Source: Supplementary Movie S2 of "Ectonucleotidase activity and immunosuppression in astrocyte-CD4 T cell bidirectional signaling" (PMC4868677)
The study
The authors culture purified primary astrocytes from newborn mice with CD4 T cells, resting or pre-activated with anti-CD3/CD28 antibodies, and ask how each cell type affects the other, including through surface enzymes that break down extracellular ATP.

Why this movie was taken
It is one of a pair comparing astrocytes cultured alone with astrocytes co-cultured with activated T cells (96 h in the matching figure). This file is probably the co-culture, but nothing in the frames confirms it. Cells are loaded with the calcium dye Oregon Green (shown in grey, brighter when cytosolic calcium rises). Widefield fluorescence, 40x objective, single panel, no stimulus described. The methods state 2 Hz for 500 s; the file has 500 frames, so the exact frame interval is uncertain. No clock or scale bar is visible. No T-cell label is described, so cell types cannot be assigned from the frames.

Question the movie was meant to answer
Do the astrocytes show spontaneous calcium changes, in how many cells, and does this differ between the two culture conditions?

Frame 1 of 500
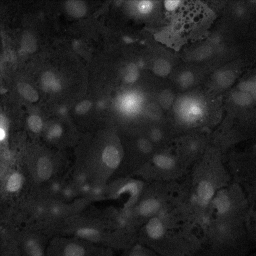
These cells form a flat, near-confluent sheet, as cultured astrocytes do: broad, thin cytoplasm meets along faint borders, and each cell shows an oval nucleus. From other work, astrocytes raise cytosolic calcium mainly when IP3 opens ER stores, with entry across the plasma membrane contributing, and SERCA and membrane pumps then clear it. ATP released by one cell can trigger this in neighbours through P2Y receptors, and gap junctions can pass IP3 between them. Enzymes such as CD39 and CD73 convert that ATP to adenosine, so activated T cells could plausibly alter the signalling. The movie asks which cells fire without a stimulus.

Most cells look dim and similar, consistent with low resting calcium, though one frame cannot separate rest from a slow rise. Their nuclei outshine the cytoplasm, probably because dye enters the nucleus and the cell is thickest there, so this need not mean high nuclear calcium. A few rounded, very bright cells could be thick, dye-rich, calcium-loaded or dying; two are blurred, so probably sit above the sheet. One angular cell is riddled with dye-excluding vacuoles, suggesting stress. Small blurred spots could be T cells, debris or cell fragments; without a label I cannot assign them.

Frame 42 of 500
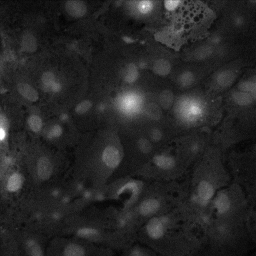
The adherent sheet stays at calcium rest: across these 41 frames no flat cell brightens and recovers, and no rise spreads to a neighbour. If these are astrocytes, leak and pump fluxes are probably balanced and IP3 is too low to open the ER stores. The very bright rounded cells and the vacuolated cell also hold steady, so their brightness is not a transient.

What moves is the population of small, blurred bodies. They shift gradually, mostly in one direction and by unequal distances, while the nuclei beneath stay put, so they are probably loose above the sheet and not organelles inside it. They are much smaller than the nuclei, which fits lymphocytes, but fragments fit too. Crawling T cells usually take divergent paths, so the shared direction favours passive drift in the medium. As they pass over a cell, they can mimic a local calcium rise.

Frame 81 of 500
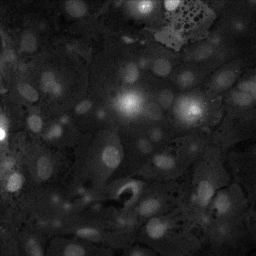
Most of the sheet remains at calcium rest. No flat cell brightens and recovers over these 39 frames, and the very bright rounded cells and vacuolated cell hold their levels, so any release from ER stores is too small or local to detect in them. Two weak changes stand out. A small, angular body beside the vacuolated cell, which had brightened by about 15% just before, relaxes to its former level by about frame 60. A grainy cell cut off by the far edge of the field begins to brighten in the last few frames, so its calcium may be starting to rise. If ATP is reaching the other cells, it is not driving a visible P2Y response. That could mean little release, rapid breakdown or simply slow, infrequent firing, and this short window cannot choose among them.

The small bodies keep shifting in largely the same direction, most by a fraction of a nucleus length, while a few barely move. This again favours passive drift, with the laggards probably touching or stuck to the cells. Speed does not exclude crawling T cells, because there is no scale. Beside the crescent-shaped cell, one body moves toward the dark gap in the sheet as part of that gap lightens. Its blurred glow probably explains this better than a cell spreading to close the gap.

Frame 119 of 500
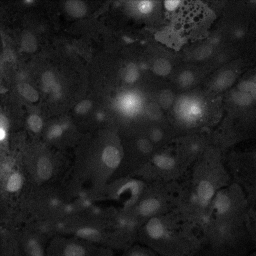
The grainy cell cut off by the edge of the field completes the first rise and recovery in the sheet. Its cytoplasm peaks near frame 85, about 20% above rest, and has settled by about frame 115, too broad and stationary for a passing body. A rise of a few frames followed by a slower fall fits IP3-driven store release, then clearance by SERCA and membrane pumps. The rest of the sheet stays quiet and no neighbour follows, so spontaneous firing exists here but is sparse. That is compatible with little ATP release, rapid ATP breakdown or poorly responsive cells, and still does not show which culture this is.

The small bodies continue the same way, most by a fraction of a nucleus length, and another enters at the edge of the field along that heading. One slides off the flank of a nucleus, which loses its bright shoulder but keeps its own brightness, so that shoulder was overlap and not nuclear calcium. Beside the crescent-shaped cell, the outer end of the dark gap reopens as a body moves clear, supporting the earlier reading of out-of-focus glow. Continued shared drift still favours loosely held cells or fragments over independently crawling T cells.

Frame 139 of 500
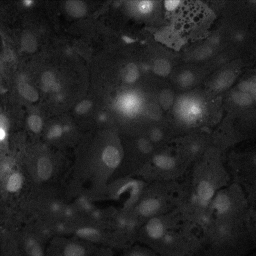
A small, angular body beside the vacuolated cell makes the largest calcium-like rise so far. It nearly doubles in brightness between frames 122 and 130, then starts to fall, and is about half recovered by frame 139. It holds its place and outline while neighbouring structures keep their brightness, so neither drift nor a general focus change explains it.

A rise of a few frames with prompt recovery suggests a burst of store release or entry, then clearance by SERCA and membrane pumps, and argues against a membrane that simply leaks calcium. The body is smaller than the nuclei around it, so it could be an attached T cell, another small cell, or an astrocyte process or fragment; shape alone cannot decide.

The flat cells beside it stay at rest, so the signal does not visibly spread by ATP or gap junctions. Far from it, the flank of a nucleus next to the bright granular cell also brightens briefly, peaking near frame 131. A loose body overlies that flank, so the flash may belong to either, and the near-coincidence is probably chance. Elsewhere the small bodies keep drifting together, and one separates further from a paired nucleus, leaving that nucleus unchanged.

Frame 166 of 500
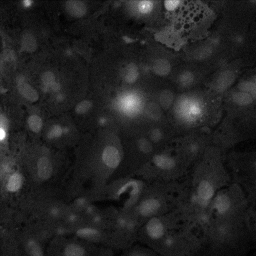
The small angular body beside the vacuolated cell clears the rest of its calcium and is back at rest by about frame 152, while its position and outline hold. The rise took about eight frames and the fall about twenty, as expected when brief release or entry ends and SERCA and membrane pumps remove the calcium. The body could still be an astrocyte process or an attached T cell, so this cannot be counted as astrocyte firing.

The flat cells show no new transient, so the event stayed local.

The crescent-shaped cell is changing shape. A dark finger, narrower than half a nucleus length, now extends from the gap into the cell's brightest part, which dims there by about a third over this interval and the one before. No loose body crosses it, so passing glow does not explain it. The cell's inner edge may be drawing back, or a dye-excluding vacuole or protrusion may be pushing in.

Near the gap, most small bodies continue along the shared heading, but a touching pair separates, its members slipping apart sideways. Uneven flow or adhesion could do this; so could cells crawling independently, which makes the purely passive reading a little less secure.

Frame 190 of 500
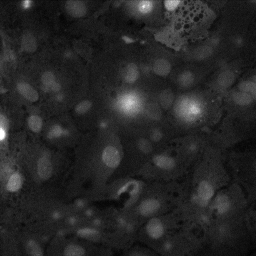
The small angular body begins a second calcium rise, in place, from about frame 175, and is still climbing at frame 190. A second rise after full recovery suggests a living cell or process repeatedly releasing or admitting calcium, and this one builds more slowly than the first, as gradual entry or small repeated releases would.

The flat cells stay at calcium rest. Beyond the vacuolated cell, beside a bright rounded cell, the haze around a nucleus fades, but loose bodies have been passing along that nucleus, so shifting out-of-focus light explains it better than falling calcium.

The dark finger inside the crescent-shaped cell pushes deeper, and its tip rounds up as brighter cytoplasm begins to close across its neck. This looks like a pocket forming within or against the cell, for instance a vacuole pinching off from the gap or a dye-poor protrusion seen from above; the movie does not say which.

Most loose bodies still drift together.

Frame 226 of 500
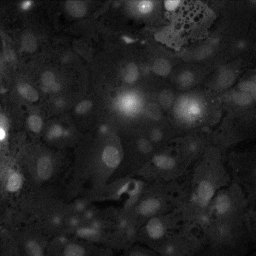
The flat cells remain at or near calcium rest: none shows a clear rise and recovery. The small angular body crests near frame 197, about 60% above rest, eases, and crests again near frame 224, so it stays raised across all 36 frames. From other work, sustained entry after store release can hold calcium up this way; two crests within one elevation suggest repeated pulses added to it. Its neighbours stay quiet, so the signal still does not visibly spread.

Within the crescent-shaped cell, the dark finger is now a round pocket about a third of a nucleus length across, cut off from the gap by a bright bridge. The bridge forms as the pocket deepens and the cell's bright arm stays in place, and no loose body passes there, so cytoplasm has probably closed behind a vacuole-like space. A dye-poor process or cell lying on or under this one could look the same.

Most loose bodies keep their shared heading, but one takes an oblique path toward the elongated nucleus nearby. That divergence leaves room for some active crawling, or for uneven flow and tethering to the sheet.

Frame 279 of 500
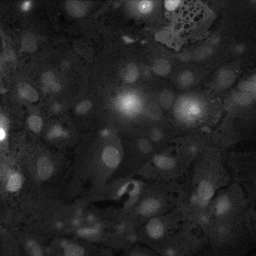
Two cells at the edges of the field fire while most of the sheet stays at calcium rest. One, with a touching pair of nuclei beyond the bright granular cell, brightens by about half in a few frames, peaks near frame 259 and is clearing slowly by frame 279. The grainy cell that fired near frame 85 rises again, peaking near frame 262. They lie on opposite sides of the field with quiet cells between, so this looks like independent store release and not a wave. In the last frames, cytoplasm beyond the bright granular cell also begins to lighten.

The small angular body ends its second elevation, reaching rest by about frame 255, and starts another near frame 270. Recovery from so long a rise argues against a permanently leaky membrane.

One nucleus beyond the crescent-shaped cell gains a brighter patch because a loose body drifts over its flank; a nuclear calcium rise should brighten it more evenly. The loose bodies otherwise keep their shared heading at unequal speeds.

Inside the crescent, the dark pocket is largest near frame 255. By frame 279 the bridge that cut it off is narrowing, so the pocket is starting to rejoin the gap.

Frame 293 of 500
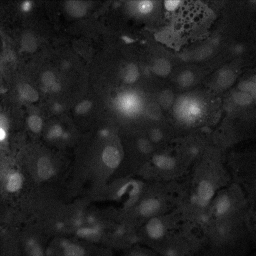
A flat cell next to the bright granular cell fires a brief calcium transient. Its thin cytoplasm brightens by about 40%, peaking at frame 283, and is mostly recovered by frame 288. The rise starts beside the small crescent-like fragment and along the cell's border and reaches the far side about three frames later. That spread suggests a short wave inside the cell, as expected when IP3-driven release recruits neighbouring ER stores and SERCA and membrane pumps then clear the calcium. Nearby nuclei hold their place and brightness, so focus or drift explains it poorly. The fragment rises and falls with the cell, so it probably belongs to it. The signal stops at this cell's borders, so the frames show no spread by ATP or gap junctions.

The neighbour with the touching nuclei is meanwhile finishing its own recovery. Its peak came about 24 frames earlier, so a delayed influence is possible, but one pairing could be chance.

The small angular body stays raised in its new elevation, with a small dip and recovery. In the crescent-shaped cell, the bridge has gone and the dark pocket, again open to the gap, is shrinking.

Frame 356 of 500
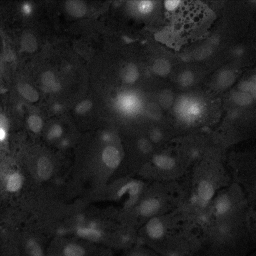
The flat cell beyond the bright granular cell fires a second calcium transient. It begins near frame 342, peaks near frame 348 at a height like the first, and is almost recovered by frame 356. The rise again starts at the crescent-like fragment and crosses the cell in about five frames. The same starting point suggests a fixed release site, perhaps where ER stores or IP3 receptors are densest. The two peaks lie about 65 frames apart, time enough for stores and receptors to recover. Before this, the grainy cell at the edge of the field makes another low, broad rise between about frames 315 and 345.

The small angular body crests near frame 303 and is back at rest by about frame 335, ending its third main elevation. Its outline holds and its neighbours keep their brightness, so focus explains this poorly. Another recovery shows working calcium clearance, but does not tell an astrocyte process from an attached T cell.

Inside the crescent-shaped cell, bright cytoplasm refills the dark pocket by about frame 325 and stays, so that shape change was reversible. Loose bodies keep their shared heading, and several nuclei lose blurred shoulders without dimming, confirming those were overlap.

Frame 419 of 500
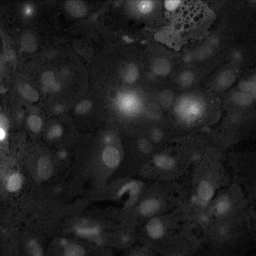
The flat cell beyond the bright granular cell fires a third calcium transient, peaking near frame 401, about 53 frames after the second. It again begins at the crescent-like fragment, crosses the cell within about four frames and is over by about frame 410. Three similar events support regenerative IP3-driven release with pump recovery at a steady site.

The neighbour with the touching nuclei fires a second time, with a fast rise, a peak near frame 364 and a fall lasting some 30 frames. It peaked before the flat cell's first transient but after its second, and does not accompany the third. That changing order gives no sign of coupling by ATP or gap junctions. The grainy cell at the edge of the field makes a weaker rise near frame 387.

A speck beside the small angular body more than doubles its brightness near frame 375 and is back by about frame 398, without moving. The angular body shows no matching flash, so if both belong to one process, calcium rises in one compartment without filling the other. Two separate small cells or fragments would fit equally well. The angular body begins another rise after about frame 410.

Loose bodies keep drifting at unequal speeds.

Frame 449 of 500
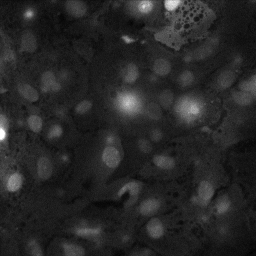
Several cells raise calcium close together, the busiest stretch so far. The grainy edge cell peaks near frame 432, a cell beyond the vacuolated cell near 435, and the neighbour with the touching nuclei near 437. The very bright rounded cell against the vacuolated one then brightens by roughly a quarter, peaking near frame 446. That cell can evidently still signal, so its steady brightness until now did not mean calcium overload. The vacuolated cell between them lightens too, but glow from its bright neighbour could explain that.

The flat cell beyond the bright granular cell begins a fourth transient near frame 442, again from the crescent-like fragment, and is almost at its peak by frame 449. The small angular body climbs steadily.

The step from the cell beyond the vacuolated one to the bright rounded cell, about ten frames over less than two nucleus lengths, is the best candidate for spread by ATP or gap junctions so far. No front crosses the cells between the other firing sites, however, and several of these cells already fire repeatedly, so overlap by chance remains likely for them.

The speck beside the angular body stays quiet, and loose bodies keep their shared drift.

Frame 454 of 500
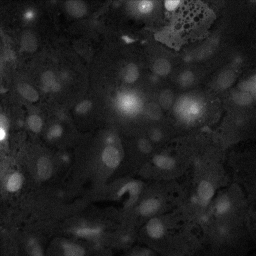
The flat cell beyond the bright granular cell is now clearing its calcium. Its cytoplasm is lightest near frame 450 and has lost part of its rise by frame 454, while neighbouring nuclei keep their place and brightness. The crescent-like fragment, where this rise began, dims only slightly. Brief IP3-driven release followed by SERCA and membrane-pump uptake would explain this. It is the cell's fourth transient, with peaks near frames 283, 348, 401 and 450. The gaps shorten from about 65 to 53 to 49 frames, a fairly regular cycle that could be set by how fast the stores refill and the IP3 receptors recover.

The very bright rounded cell beside the vacuolated one is also recovering. The neighbour with the touching nuclei keeps a raised plateau instead, so clearance differs between cells that rose at about the same time. The small angular body is at or near the crest of its current elevation.

No bordering cell begins to brighten as the flat cell recovers, so this event hands on no visible signal through ATP or gap junctions.

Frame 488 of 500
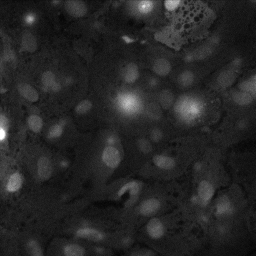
The flat cell beyond the bright granular cell does not go straight back to calcium rest. It lingers part-way down, makes a lower second hump near frame 476, and reaches rest only by about frame 488. Its earlier transients ended cleanly, so calcium release or entry probably continued for a while after this one. The crescent-like fragment follows the same slow decline, as expected if it belongs to the cell. No bordering cell fires in the wake of the event, so there is still no visible spread through ATP or gap junctions.

The very bright rounded cell beside the vacuolated one is back at rest by about frame 465. The neighbour with the touching nuclei instead holds its raised plateau to the end of the interval, unlike its two earlier rises, which recovered within some 30 frames. Sustained entry balanced by pumping could hold it there, although a loose body resting over it could add some glow.

The small angular body dips near frame 475 and rises again, giving its current elevation two crests, as its second and third had.

Loose bodies keep their shared drift. One merges with the shoulder of a nucleus, and the elongated nucleus becomes better defined, probably as overlying glow moves; neither looks like nuclear calcium signalling.

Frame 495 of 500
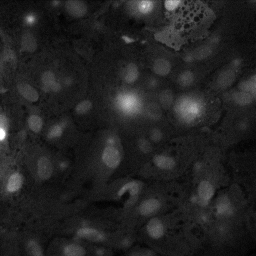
The sheet makes no new calcium rise over these seven frames, and the flat cell that fired four times remains at rest. The neighbour with the touching nuclei and the small angular body both hold their elevations, so calcium entry probably still balances pumping in each. Slight changes in how sharply other nuclei and borders stand out come with a frame-wide brightness flicker and need no calcium explanation.

With the recording nearly over, five stationary cells have fired: the flat cell, its neighbour with the touching nuclei, the grainy cell at the edge of the field, the cell beyond the vacuolated one and the very bright rounded cell beside it. The first three fired repeatedly. Most nuclei in the middle of the sheet have stayed quiet throughout. Such local activity fits low IP3 and little effective ATP signalling in most cells, but faint transients could be missed. These frames alone cannot say whether T cells caused the quiet.

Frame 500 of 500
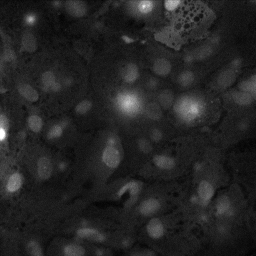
The sheet ends the recording at calcium rest: no flat cell makes a distinct rise and recovery in these last five frames. The small angular body loses about a third of its remaining elevation by frame 500, so pumps are probably starting to clear it, though the recording stops before recovery is complete. The neighbour with the touching nuclei is still raised. Other nuclei look slightly better defined, but a frame-wide brightness flicker explains that better than nuclear calcium.

Across the movie, the clearest activity is this body's repeated, long elevations, the flat cell's four brief transients from one starting site, and repeated firing in two cells at the field edges. None of these visibly recruited neighbours; only the step between two cells beside the vacuolated one near frames 435–446 could be spread. That pattern suggests mostly independent calcium handling with little effective ATP or gap-junction signalling, but it cannot separate ATP breakdown from low release or weak receptor response. Nor can these frames show whether T cells are involved.

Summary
The flat cells, probably astrocytes, mostly kept cytosolic calcium low, but a few fired. From other work, astrocytes fire when IP3 opens ER stores and pumps then clear the calcium; in mechanically triggered waves, gap junctions recruit near neighbours and released ATP more distant ones (PMC5640625). One flat cell beyond the bright granular cell fired four times, peaking near frames 283, 348, 401 and 450, each time from the same corner. Its neighbour with touching nuclei rose near 259, 364 and 437, and stayed raised after the last. A grainy cell at the field edge rose near 85, 262, 325, 387 and 432. A cell beyond the vacuolated one (435) and the very bright rounded cell beside it (446) each rose once. A small angular body peaked near 130, then had longer elevations of about 175–250, 270–330 and from 410 to the end, most with two crests. Meanwhile small loose bodies drifted mostly in one direction above the sheet, and a dark pocket grew into the crescent-shaped cell (about frames 120–255) and refilled by 325.

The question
Yes for this culture: spontaneous calcium changes occur, in about five cells out of roughly thirty visible nuclei, plus the angular body and a speck beside it (frame 375), which may not be astrocytes. Most central nuclei never fired. This is a minimum, because faint events could be missed. The study's companion movie is far livelier: 33 of its 42 bright regions rose by at least 8%, against 11 of 45 here, several of which were only drifting bodies or parts of one cell. The companion shows no drifting bodies, whereas 27 were followed here. That supports, without proving, that this is the co-culture and the companion the astrocytes alone, so astrocytes probably fire less after contact with T cells. One field each, without cell labels, cannot establish this or tie it to ATP breakdown.

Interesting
1. The flat cell's transients start beside the same fragment, cross it in about three to five frames, and come 65, 53 and then 49 frames apart. A fixed release site with store refilling could set this rhythm. I am confident of the four events, less so of the mechanism. Confocal imaging, IP3-receptor block and removal of external calcium would test it.

2. Five cells and the angular body rose between about frames 430 and 451, and one step beside the vacuolated cell may be spread. Chance overlap of independent cycles is the main alternative. Applied ATP, P2Y blockers, CD39 inhibition and a dye-coupling assay would distinguish low ATP, weak receptor response and poor coupling.

3. The loose bodies share a heading but differ about fourfold in speed, from roughly a fifth to four-fifths of a nucleus length per 100 frames. Slow flow with intermittent adhesion could explain this, and if they are T cells, contact with the sheet might hold them. I am sure of the shared drift, but not of their identity. Labelled T cells, stopped or reversed flow and integrin-blocking antibodies would test it.

